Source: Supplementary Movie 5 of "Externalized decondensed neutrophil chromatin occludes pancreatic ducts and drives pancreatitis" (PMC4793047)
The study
The authors ask what neutrophils do inside pancreatic ducts and whether this matters for pancreatitis, using mouse models, patient samples and cultured human blood neutrophils. In culture they test components of pancreatic juice, including bicarbonate, for effects on neutrophils and their chromatin.

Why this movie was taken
It is one of several live recordings of bicarbonate-treated neutrophils. Neutrophils from healthy human donors were left to adhere to the coated surface of an Ibidi flow chamber for 30 min at 37°C and 5% CO2, then 75 mM NaHCO3 was added and they were incubated for a further 120 min. Green is Sytox Green, a DNA dye that does not enter intact cells; it detects extracellular DNA and DNA of permeabilized cells only. Single fluorescence panel with black side borders; no untreated control is shown. About 2 min of real time is compressed to about 7 s (16x). No clock or scale bar is visible; flow direction and speed are not given.

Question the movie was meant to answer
What form does the Sytox Green-labelled DNA take in the chamber after bicarbonate treatment, and how does it behave under flow over about two minutes?

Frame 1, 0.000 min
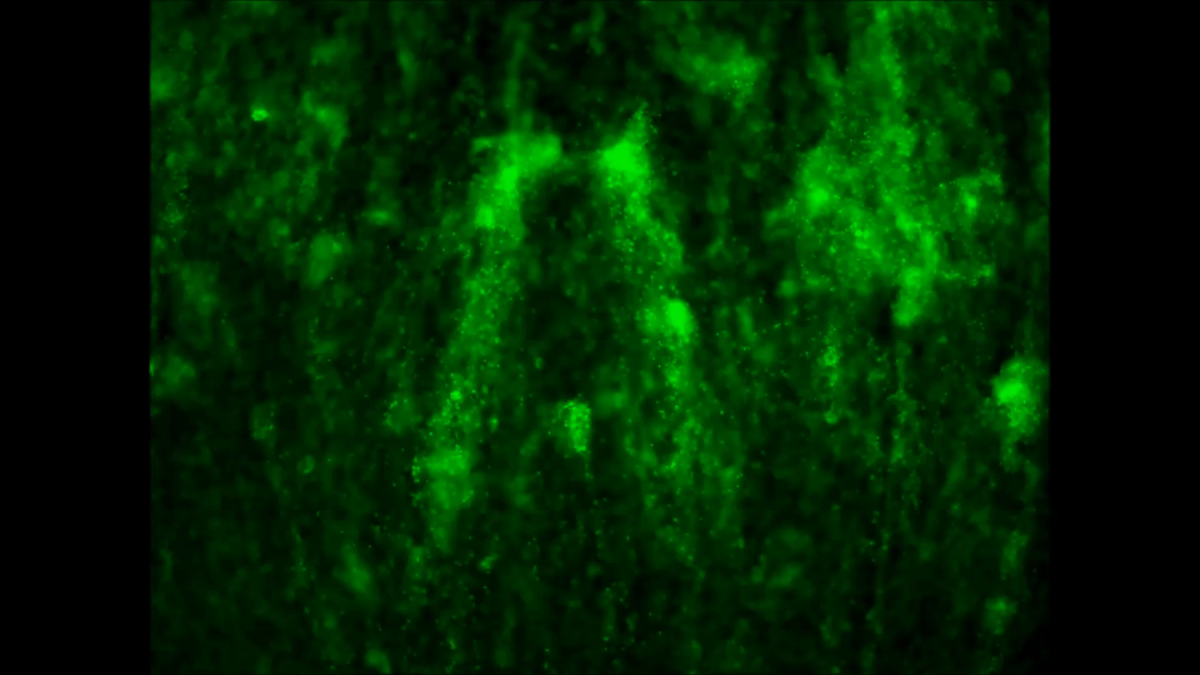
Neutrophils normally keep their DNA packed in lobed nuclei behind intact membranes, where Sytox Green cannot reach it. In other work, activated neutrophils decondense their chromatin, helped by histone citrullination by PAD4 and by granule proteases, and expel it as neutrophil extracellular traps (NETs): sticky DNA carrying histones and granule enzymes. At high cell density these NETs can clump into aggregates. Pancreatic duct cells secrete bicarbonate-rich fluid, so a neutrophil entering a duct meets both this ion and a current; the chamber imitates that pairing and asks whether the resulting DNA stays anchored, deforms or moves.

After two hours in bicarbonate, much DNA is already accessible, and it is clumped rather than evenly spread. Two long, dense bands splay apart from neighbouring heads, a broad ragged mass lies beside them, and smaller clumps and faint strands fill the spaces between. Many strands share one axis, probably that of flow, which suggests that drag has drawn out cohesive material. The bright specks within and between the clumps could be nuclei of permeabilized cells or DNA fragments; without a scale bar I cannot tell. NET aggregates are the likely reading, but Sytox alone cannot exclude DNA spilled by necrosis, and one frame cannot show movement.

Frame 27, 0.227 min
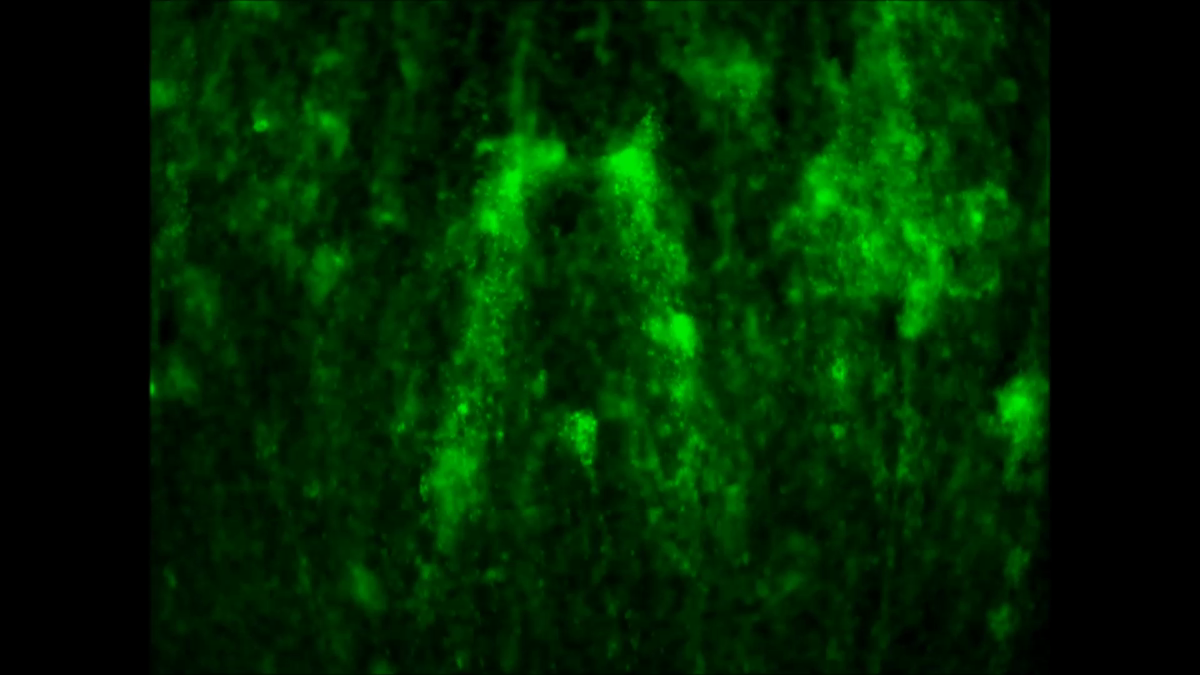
The extracellular DNA creeps slowly upstream, toward the band heads, for the first 0.18 min. The ragged mass's tail shifts about four times as far as the heads and the second band's clump about twice as far, so stretched chromatin is probably shortening as an earlier pull eases. The bright specks within the tail travel with it and are therefore caught in the DNA rather than floating free. The current has not stopped, however: at 0.12 to 0.18 min a small DNA fragment slides the other way, down the thin strand and over the first band's head. Flow therefore runs from heads to tails.

After a slight upstream jerk at 0.19 min, everything is drawn downstream. By 0.23 min the mass's tail and the small clumps near it have moved about three times as far as the heads, so rising drag is starting to stretch a tethered network. A sideways step shared by most structures may be chamber drift. No clump tears, detaches or merges, and I see no new DNA release.

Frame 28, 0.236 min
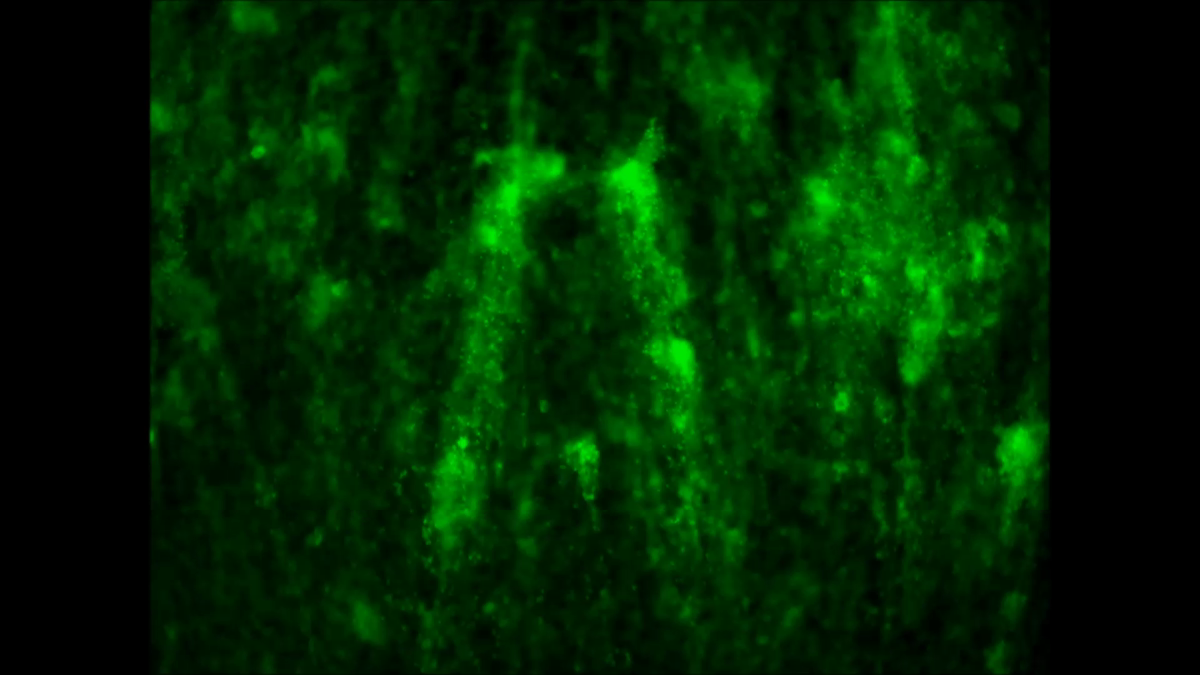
The extracellular DNA is now stretching hard under a pull. In about half a second everything shifts toward the tails of the bands, but by unequal amounts. The band heads advance least within the bands, the second band's clump goes about twice as far, and that band lengthens. The tail of the ragged mass and the dense clump beyond it travel about three times as far as the heads, while the mass's edge nearest the bands lags behind even these.

A chamber shift would carry everything equally, so this unequal motion favours drag from flow running from heads to tails. The specks smear along the same axis, as fast motion would make them do. The heads are probably near anchors, stuck to the coated surface or adherent cells, with compliant DNA trailing behind. Long chromatin fibres, entangled and perhaps bridged by histones, could extend this way without breaking. The bands stay continuous and no clump visibly detaches. Whether they recoil would show if the stretch is elastic.

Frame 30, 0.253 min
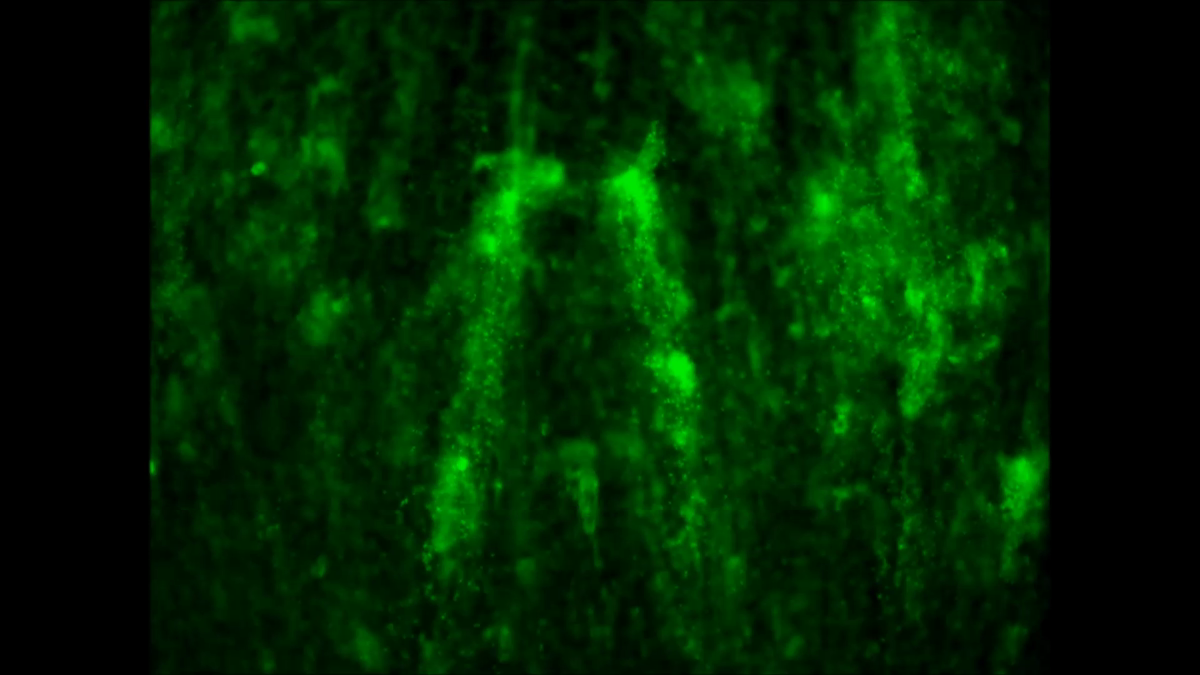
The extracellular DNA keeps stretching for another second, at about a third of the pace of the preceding half second. The two band heads advance little while material near their tails moves two to three times farther, so the bands lengthen without parting. This strengthens the view that the heads sit near anchors and drag pulls on compliant DNA downstream. A thin strand running upstream from one head may be one of its tethers.

Distance from the heads is not the whole story. The tail of the ragged mass advances well beyond a small ring-shaped clump that started close beside it, and the mass's upstream edge lags. Neighbouring aggregates therefore slip past one another, probably because they have separate attachments or sit at different heights in the current. The speckled wisp between the bands shows the same: it narrows and travels about as far as the mass's tail, sliding out from over a smooth, blurred patch that it had covered.

The slowing could mean that tension is catching up with the drag, or that the surge is fading. Nothing recoils, so elastic stretch cannot yet be told from viscous creep. No clump clearly tears free.

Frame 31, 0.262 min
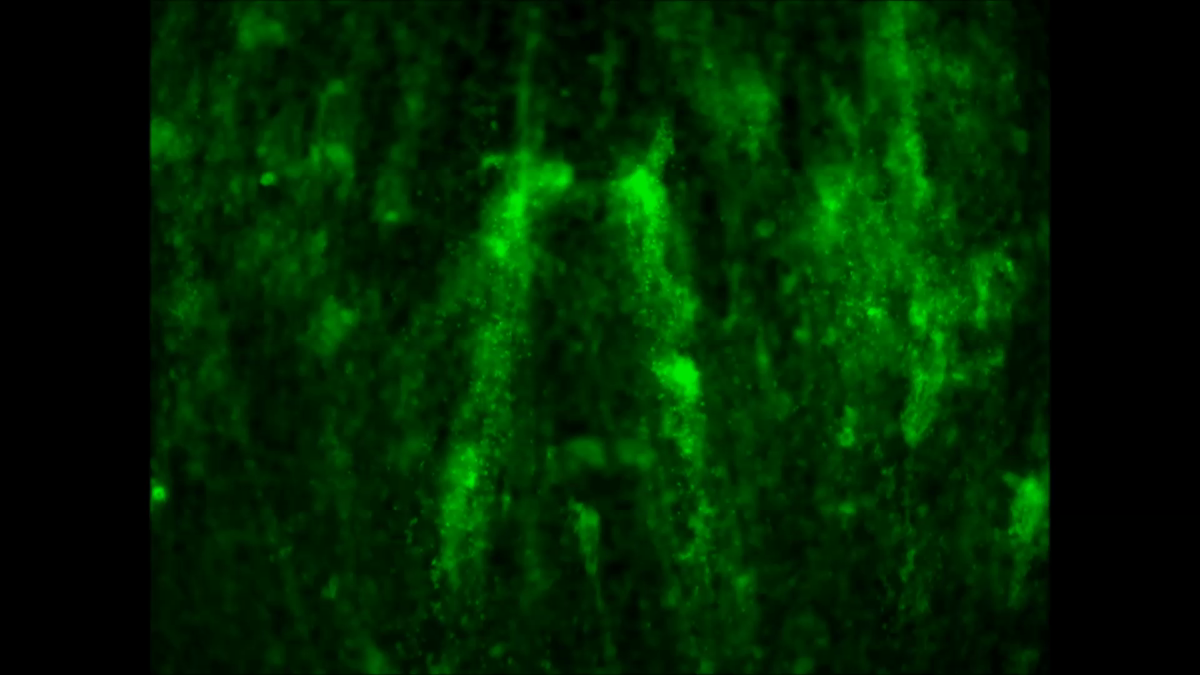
The extracellular DNA is still being drawn downstream, and the wisp between the bands now clears the two faint patches it lay beside. It moves nearly twice as far as the mass's tail, trailing a longer thread, and a dark gap opens behind it. This need not be a break: one patch was visible beside the wisp from the start, and both patches are smooth and blurred while the wisp is sharply speckled, so they probably lie at different heights and are separate aggregates. The wisp seems to have a longer or weaker attachment than its neighbours.

The ragged mass stretches internally: its upstream clump hardly advances downstream, its middle moves moderately and its tail moves farthest, again outpacing the ring-shaped clump. The tail now shows fine parallel fibrils, probably DNA bundles aligned under tension, although sharper focus could also reveal them. The band heads hold while the second band's clump still moves away from its head.

Most structures also step sideways by a similar amount, which probably reflects chamber drift; the graded downstream stretch does not. Nothing recoils.

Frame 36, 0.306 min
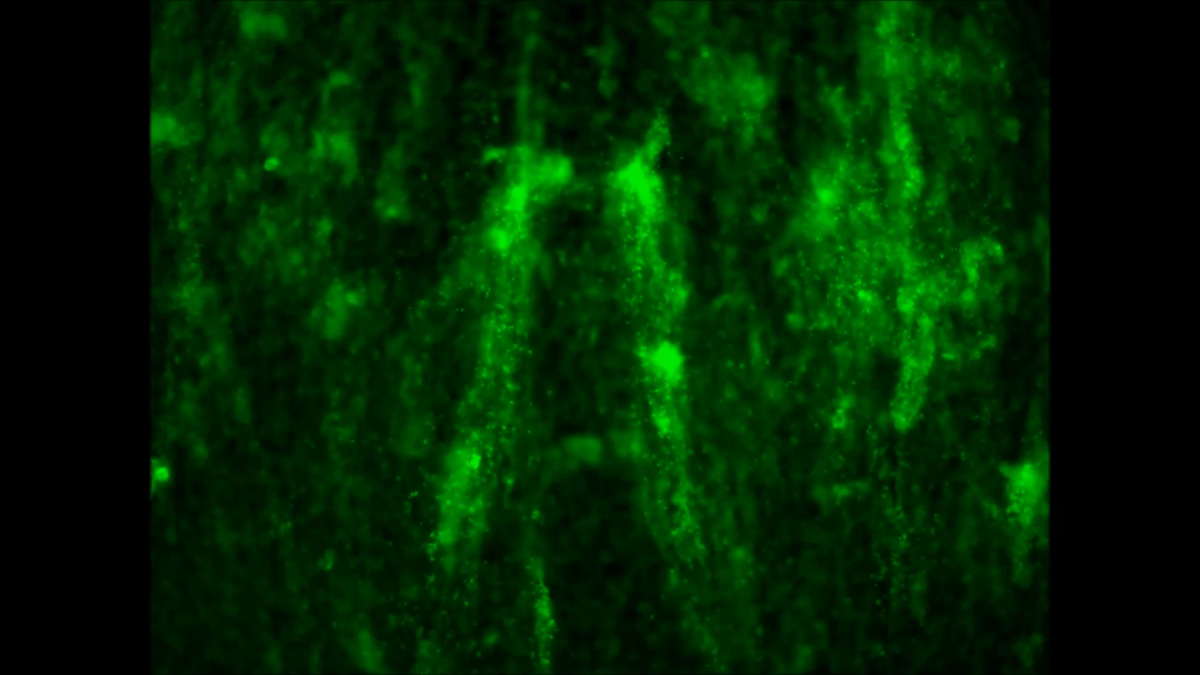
The extracellular DNA now partly springs back, while one small piece keeps going. After a brief back-and-forth, the clump on the second band, the middle and tail of the ragged mass and the ring-shaped clump all retreat upstream, mostly after 0.28 min. They move about twice as far as the band heads and the mass's upstream clump. Chamber drift may account for the shared part, but not for this gradient. This is faster than the slow creep of the opening seconds and suggests that some of the stretch was elastic, with entangled, crosslinked chromatin fibres storing tension and shortening as drag eased. How much is permanent creep cannot yet be judged.

The wisp between the bands goes the other way, lurching downstream and sideways toward the first band's tail as it narrows into a thread, with its largest step at about 0.29 min and little advance after that. Flow therefore persists and has not reversed where the wisp lies. Its quick slowing suggests that a tether or a surface contact caught it, or that the flow weakened. The patches it left behind do not follow, which fits separate aggregates.

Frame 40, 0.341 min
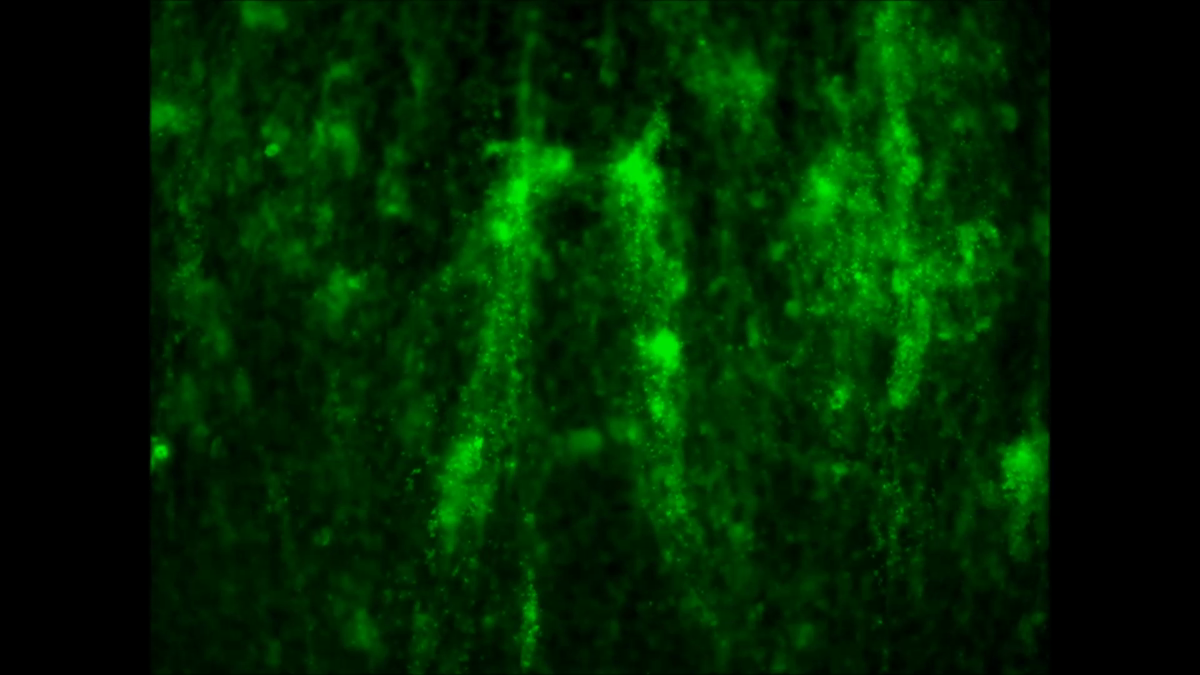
The extracellular DNA continues to recoil, more gently now. The mass's tail and the dense clump beyond it retreat farthest upstream, about three times as far as the band heads. The ring-shaped clump, the second band's clump and the first band's tail move intermediate distances, so the shortening is again greatest away from the probable anchors. For the mass's tail much of this comes in the first half second, and the rest follows in smaller steps. That fits a viscoelastic network in which stretched chromatin shortens quickly while entangled fibres slide back more slowly, although a gradual easing of flow could look the same.

Seemingly isolated clumps also retreat, so they are probably tethered by DNA too thin to see. Brief backflow is possible, but the wisp between the bands argues against a uniform reversal: it does not recoil, and instead sidles toward the first band and settles slightly farther downstream. It is probably mechanically separate, or held by another attachment. Nothing else breaks free.

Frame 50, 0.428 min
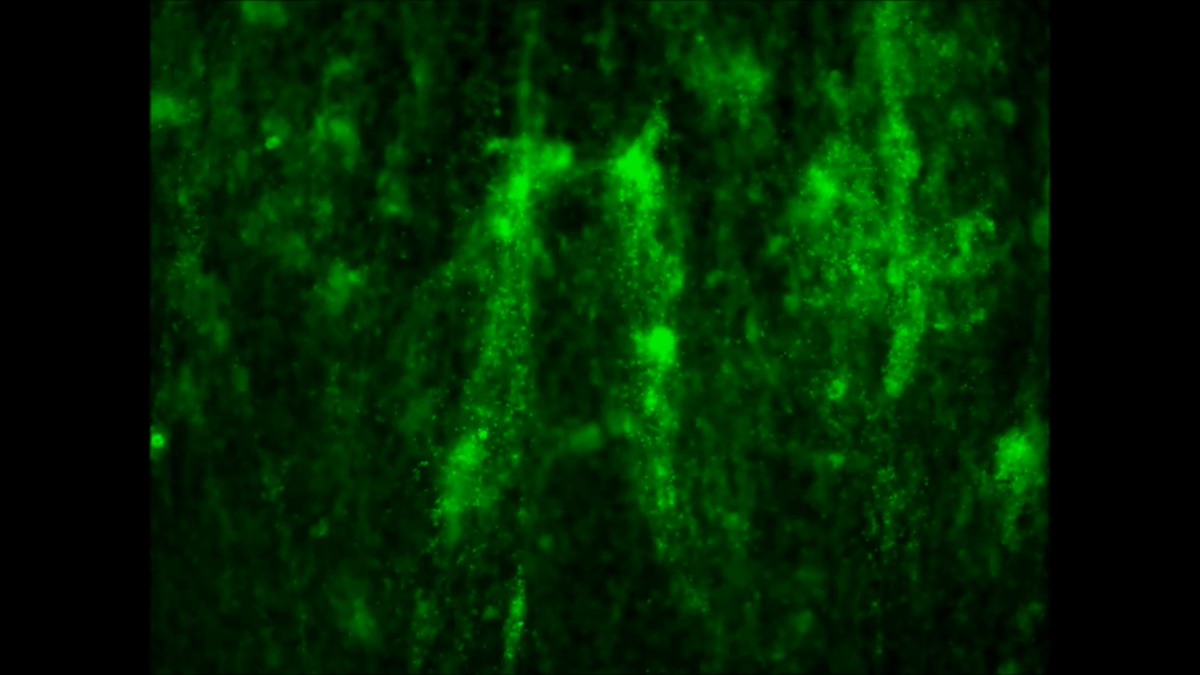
The extracellular DNA network is still shortening, but slowly, as a stretched chromatin tangle probably would once its quick elastic response is spent and entangled fibres creep back past one another. The mass's tail, the ring-shaped clump and the dense clump beyond retreat upstream in small, diminishing steps, while the band heads scarcely move. This late, slow phase supports viscoelastic recovery, although gradually fading flow could still produce it. Some isolated clumps beside the first band retreat just as far, so each aggregate probably has its own tether rather than sharing one anchor.

The second band also swings slightly toward the first, more at its lower end than at its head, as if pivoting on its attachment. The wisp drifts farthest the same way, steadily and with almost no upstream recoil. A weak cross-current or contracting side strands could do this; drift of the whole chamber would not spare the heads. The wisp therefore remains mechanically distinct, yet it is not swept away, so something probably still holds it. No clump breaks free.

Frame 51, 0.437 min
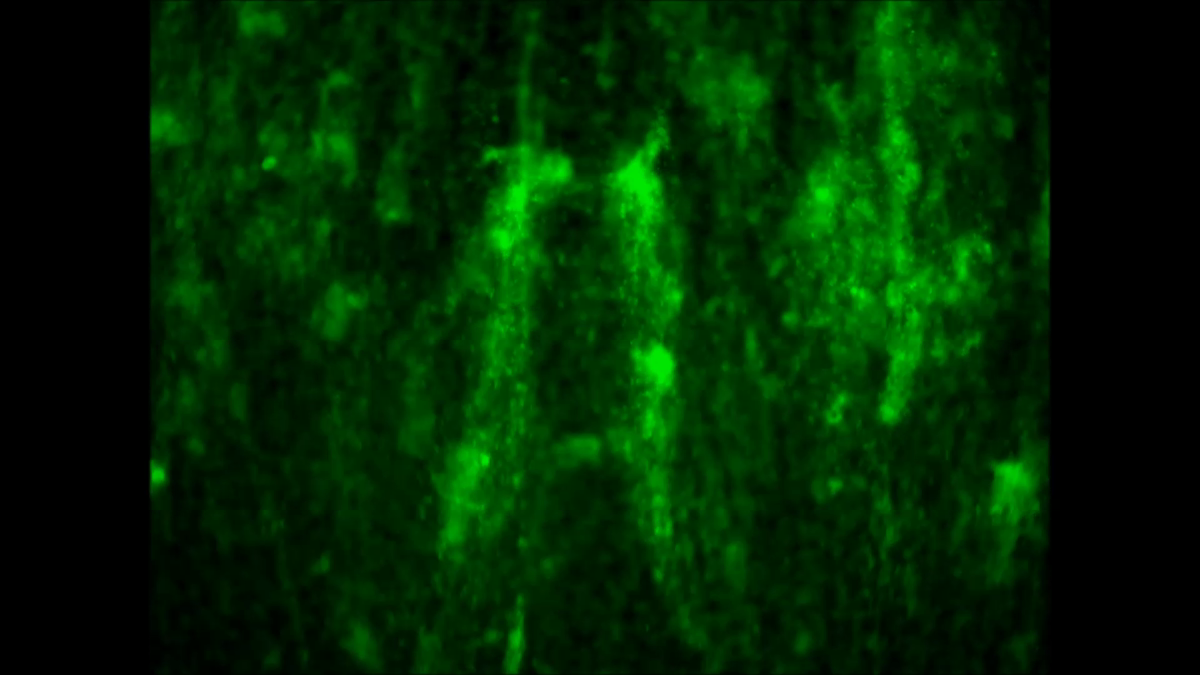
The extracellular DNA is being pulled downstream again, abruptly ending the slow recoil. In about half a second the band heads and the ragged mass's upstream clump move slightly, while the second band's clump and the ring-shaped clump go about twice as far and the mass's tail a little farther still, so the second band and the mass lengthen. A shared shift of the chamber could explain the smallest movement but not the rest, so drag has probably surged, as it would in pulsed or hand-driven flow. The network yields again at its downstream parts and holds at the same probable anchors, as a tethered, viscoelastic chromatin tangle should.

Isolated clumps well away from the bands move nearly as far as the mass's tail or farther, which fits separate, compliant tethers. The wisp beyond the bands also advances about as far as the mass's tail, and more than the adjacent band clump, so whatever held it is now giving way or stretching. The smooth patches it left earlier move less. A faint strand still links the two heads, and no large clump visibly breaks free.

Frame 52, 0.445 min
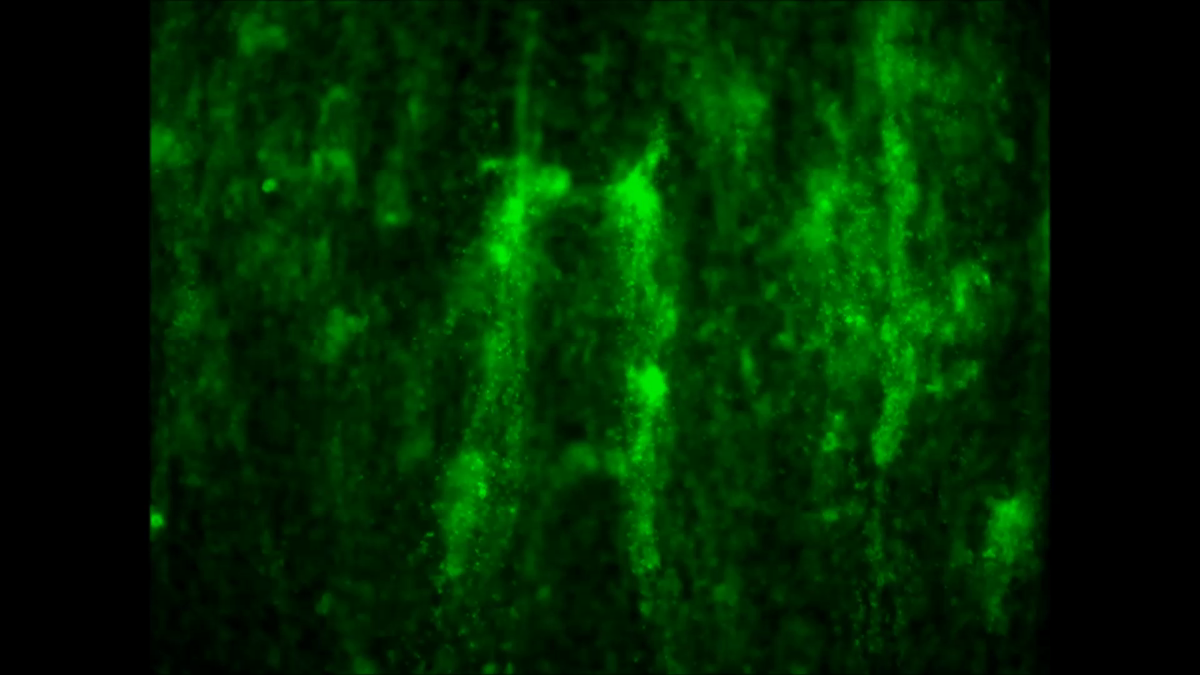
The extracellular DNA is stretching again, and downstream parts gain most in this further half second. The band heads advance least of the band material, the second band's clump goes somewhat farther, and the ring-shaped clump about twice as far as the heads. The mass's tail advances about three times as far as the heads, gaining on the ring-shaped clump beside it, so drag probably stays high and the chromatin tangle extends rather than slides as one sheet. The dense clump beyond moves as far, consistent with a compliant tether of its own.

The second band's lower part also swings toward the first while its head holds, as a flexible band pivoting on an anchor would.

The speckled wisp has now gone. To leave the field in this half second it must have travelled farther than any tethered part, so its last attachment probably failed and the current swept it away; a focus change is less likely, because the specks nearby stay visible. The smooth patches at the faint arch beside the second band remain, as separate material. No large aggregate visibly detaches.

